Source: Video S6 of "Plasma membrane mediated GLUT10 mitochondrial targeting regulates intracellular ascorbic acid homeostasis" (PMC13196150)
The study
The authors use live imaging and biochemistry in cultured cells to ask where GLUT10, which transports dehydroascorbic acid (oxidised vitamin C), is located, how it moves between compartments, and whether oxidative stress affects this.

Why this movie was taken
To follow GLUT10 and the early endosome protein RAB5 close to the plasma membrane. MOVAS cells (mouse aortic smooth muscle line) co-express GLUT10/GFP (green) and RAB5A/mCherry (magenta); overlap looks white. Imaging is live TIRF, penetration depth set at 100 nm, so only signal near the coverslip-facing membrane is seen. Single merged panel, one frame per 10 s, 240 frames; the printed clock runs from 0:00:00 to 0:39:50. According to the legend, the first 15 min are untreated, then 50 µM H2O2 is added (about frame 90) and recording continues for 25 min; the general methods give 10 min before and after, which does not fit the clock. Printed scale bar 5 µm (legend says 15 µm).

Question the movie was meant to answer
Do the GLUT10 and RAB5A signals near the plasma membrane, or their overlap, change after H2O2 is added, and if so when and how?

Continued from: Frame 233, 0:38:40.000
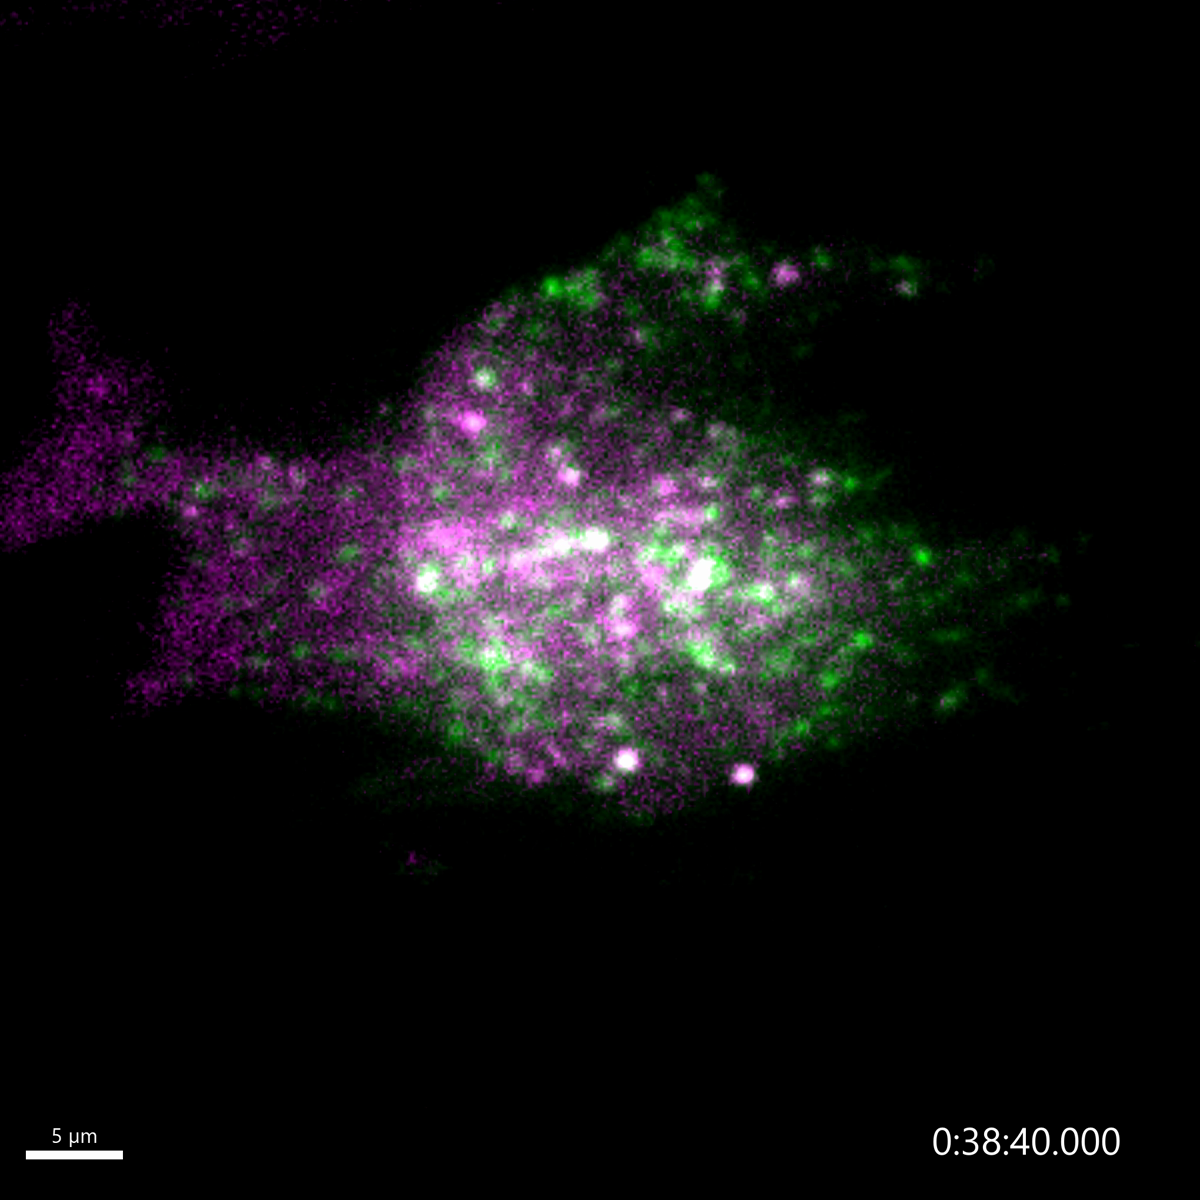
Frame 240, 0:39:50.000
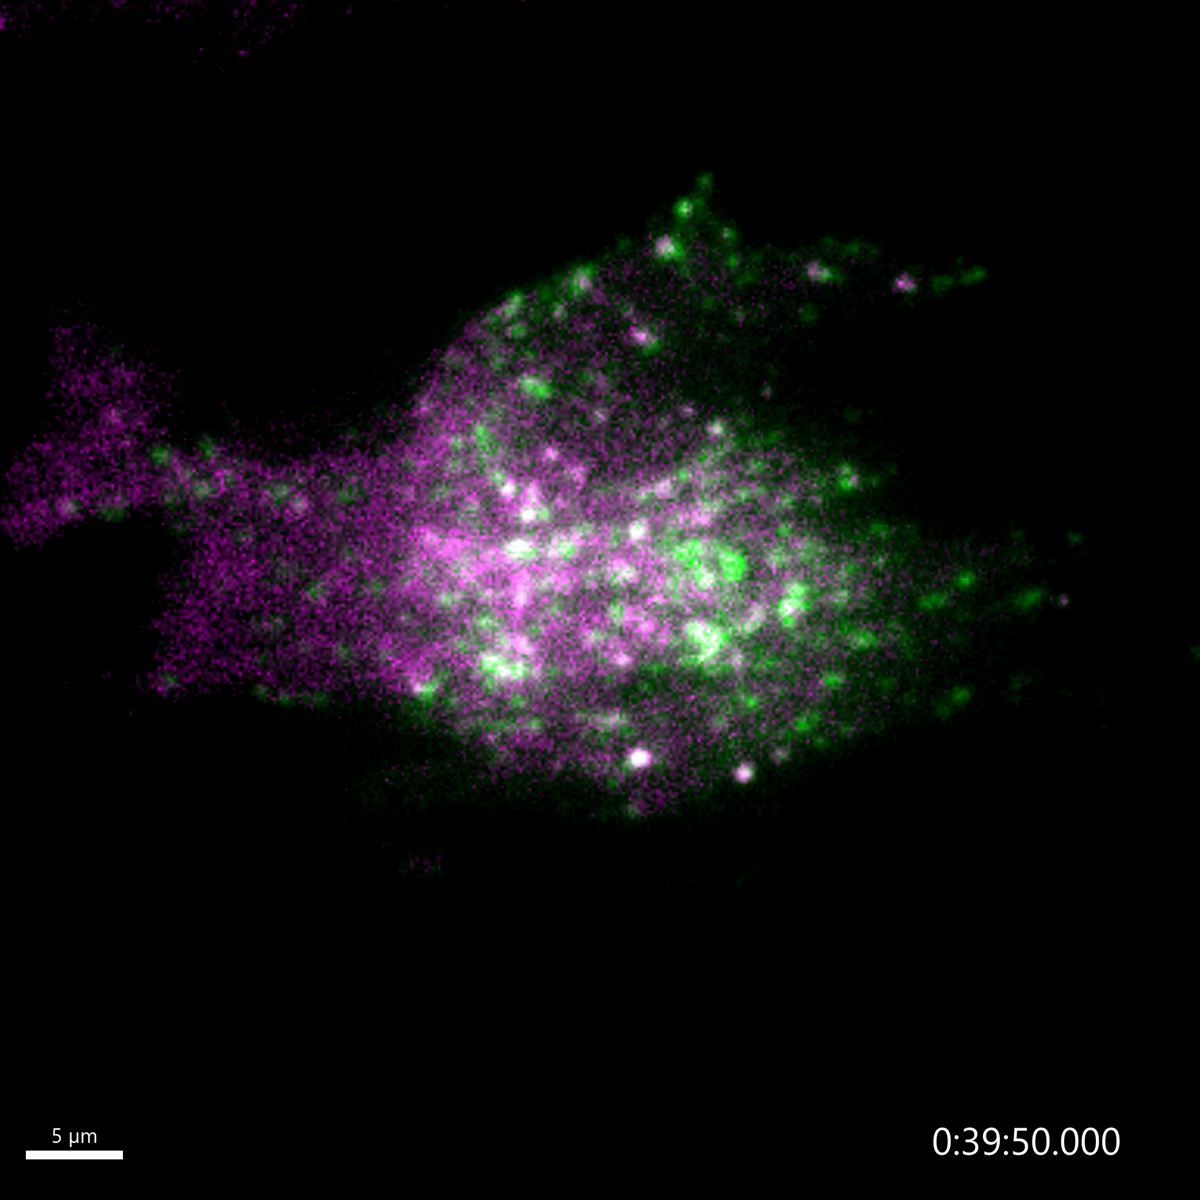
The GLUT10-rich patch toward the tapering end loses its bright mixed core within about 10-20 seconds, while GLUT10 remains in place to the end. A doubly labelled body lies just outside the patch by 39:00 and may be the departed core. So brief a partnership favours reversible docking or passing contact over lasting conversion to an early endosome, though RAB5A release or movement out of the TIRF layer would look similar.

Elsewhere under the centre, the row of mixed bodies breaks into spots, while the lower-flank cluster compacts near 39:20 and then loosens. The lower-margin endosomes stay doubly labelled, so some associations last longer.

The cell thus ends, about 25 minutes after the legend's peroxide time, with central GLUT10 and RAB5A back near the levels seen just before it. The amount of both proteins near the membrane rose and fell; the proportion of their spots that coincide stayed within or slightly below its baseline range. Peroxide may have driven that transient rise, but this single cell cannot exclude drift, focus or contact changes, and it gives no sign of a sustained gain in sharing.

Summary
This smooth muscle cell carries GLUT10, a dehydroascorbic acid transporter, in mobile membrane carriers, some of which share or adjoin early endosomes marked by RAB5A. RAB5 promotes tethering and fusion of early endosomes in other work, so overlap could mean GLUT10 entering them, docking beside them or crowding. Before peroxide the cell was already restless: both central signals rose by about a quarter in the first 2.5 minutes, a compact mixed cluster formed by about 5:50, was strongest around 8:00-9:00 and had spread into discrete carriers by 13:20, and the lower corner withdrew. From about 15:00 diffuse RAB5A stepped up across the cell, and GLUT10 followed over some four minutes. By 18:50 central GLUT10 stood about 50% and RAB5A about 35% above the levels just before. Dense clusters lasted until about 27:40, then loosened, and by 39:50 both signals were back near their pre-peroxide levels. Meanwhile the cell spread a RAB5A-hazy sheet, drew back its thicker process, and gained GLUT10 carriers near the membrane in the upper process.

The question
The movie separates two answers. Both signals near the membrane do change: RAB5A rises within about half a minute of the legend's peroxide time, GLUT10 more slowly, both stay high for over ten minutes and then decline (13:20, 22:40, 39:50). This timing fits addition near 15 minutes; nothing similar happens at 10. Their relative overlap, however, does not clearly rise. RAB5A spots lie beside 27-34% of central GLUT10 spots before and 22-33% after, against about 10% by chance; fine-scale correlation under the centre stays within or near its baseline range, and in the rest of the cell it falls. Brightening the pre-peroxide images by the measured gains makes nearly the same white area, so the whitening mostly reflects more signal. Blurring limits this comparison, because fewer spots are resolved. Peroxide is a plausible cause of the rise, but the neighbours' RAB5A increased at the same time and stayed up, and spots broadened everywhere. A shared response, focus, evanescent depth and membrane contact cannot be told apart in one cell without a mock addition.

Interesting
1. GLUT10 and RAB5A often part quickly. The shoulder body condensed by 22:00 and had broken up by 24:00; the mixed core near the tapering end lasted about two minutes. This suggests reversible docking, with moderate confidence. Faster dual-colour TIRF with single-carrier tracking, plus correlative electron microscopy, could separate docking from fusion.

2. One encounter looks more lasting. On the lower margin a GLUT10 carrier stays beside a RAB5A endosome for minutes (26:30, 30:10), touches it by about 35:10, and by 37:20 only one compact doubly labelled body remains, lasting to the end. Docking followed by fusion is the simplest reading, with moderate confidence; close packing is the alternative. Labelled transferrin, surface-tagged GLUT10 uptake and super-resolution imaging could test it.

3. The cell's polarity sharpened: diffuse RAB5A filled the spreading process side while GLUT10 thinned there, whereas the tapering end was GLUT10-rich and RAB5A-poor from the start (13:20, 22:40, 39:50). RAB5 has been linked to Rac-driven motility, but a comparison of isoforms assigned Rac1 activation to RAB5C rather than RAB5A (PMC3938722), so the haze may simply be cytosol in thin, closely attached regions. A membrane marker, a free mCherry control and a GDP-locked RAB5A mutant would test it.

